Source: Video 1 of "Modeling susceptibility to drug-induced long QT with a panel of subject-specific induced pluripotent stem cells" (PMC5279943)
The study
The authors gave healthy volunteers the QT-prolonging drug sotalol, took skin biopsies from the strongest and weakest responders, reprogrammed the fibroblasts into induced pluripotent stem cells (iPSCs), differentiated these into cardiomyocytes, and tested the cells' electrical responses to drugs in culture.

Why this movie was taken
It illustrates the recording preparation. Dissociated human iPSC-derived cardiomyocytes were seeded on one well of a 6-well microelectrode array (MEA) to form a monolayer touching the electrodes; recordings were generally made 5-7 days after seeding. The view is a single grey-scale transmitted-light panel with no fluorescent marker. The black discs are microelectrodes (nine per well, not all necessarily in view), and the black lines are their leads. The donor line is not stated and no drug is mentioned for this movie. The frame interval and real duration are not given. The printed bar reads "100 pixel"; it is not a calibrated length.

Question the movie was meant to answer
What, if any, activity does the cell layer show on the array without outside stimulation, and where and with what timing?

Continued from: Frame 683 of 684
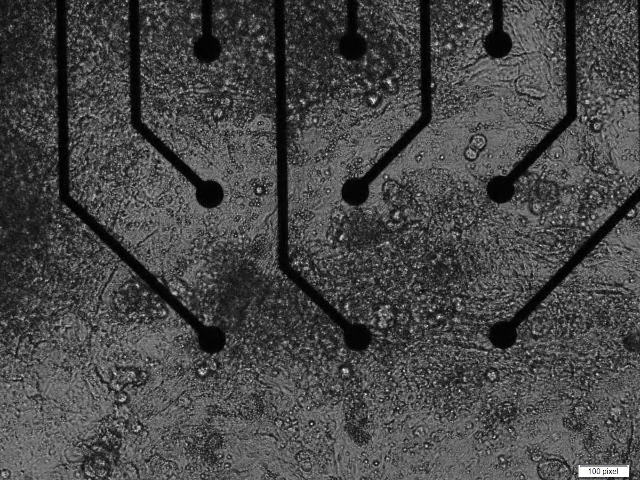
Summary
Human iPSC-derived cardiomyocytes form an uneven, attached sheet over nine electrodes, with dense, granular patches beside thinner areas of aligned cells. From other work, weak IK1, funny current and calcium cycling let such cells fire unaided. Calcium release then shortens myofilaments, gap junctions can spread excitation, and repolarization depends heavily on IKr.

The sheet beats 13 times without visible stimulation, starting near frames 43, 95, 143, 193, 239, 298, 355, 403, 466, 521, 560, 610 and 673. Each contraction rises within one or two successive images (each image is held for three file frames), is mostly undone within about ten frames, and returns the tissue to the same resting shape. Refocusing around frames 263-295 changed the sheet's appearance without a beat. The dark body creeping beyond the lower-right lead is probably debris or a loose aggregate, nudged slightly by the beats.

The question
Largely answered for mechanics. The layer contracts spontaneously and repeatedly, with no stimulus mentioned or visible. Movement is largest around the lower-middle electrode, where tissue from several sides converges between the lower-middle and lower-right electrodes. Tissue along the upper row moves on every beat too, upward and less far, across a band of thin cells that hardly moves. Onsets are about 40 to 63 frames apart, mean about 52, with a spread near 14% of the mean, so the rhythm is continuous but uneven. Played in real time at 30 frames per second this would be about 34 beats per minute, but true timing is not stated. The upper region leads by less than about one image wherever a rise is caught part-way. Electrical activity is inferred, so the pacemaker site and conduction speed remain unresolved.

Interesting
1. Dense lower tissue moves most, while a band of thin cells between the upper and lower regions hardly moves. Thin areas may hold fewer myocytes, stromal cells, or myocytes held by strong adhesion or pulled equally from both sides. The contrast is sure, its cause unknown. Troponin T and vimentin staining after motion mapping, with calcium imaging, would separate these.

2. The upper and lower regions beat one for one but move apart, and the upper one starts and recoils first. Opposite movement across a still band argues against one pulling the other, so conduction is more likely, entering from the upper side. Mechanical order is not proof: in another iPSC-cardiomyocyte sheet, excitation spread in one direction while contraction began at several sites (PMC7511828). Electrode activation times with high-speed video would decide, and conducted field potentials should persist when blebbistatin stops the pulling.

3. Intervals vary more than the roughly 3% reported for iPSC-derived cardiomyocyte clusters (PMC6773847), while the contraction pattern stays constant. This points to uneven pacemaking rather than changing conduction, with moderate confidence from 12 intervals. Long time-stamped field-potential recordings would test it, and ivabradine or ryanodine could probe funny current and calcium release. It would matter for QT measurements, because repolarization time depends on rate.

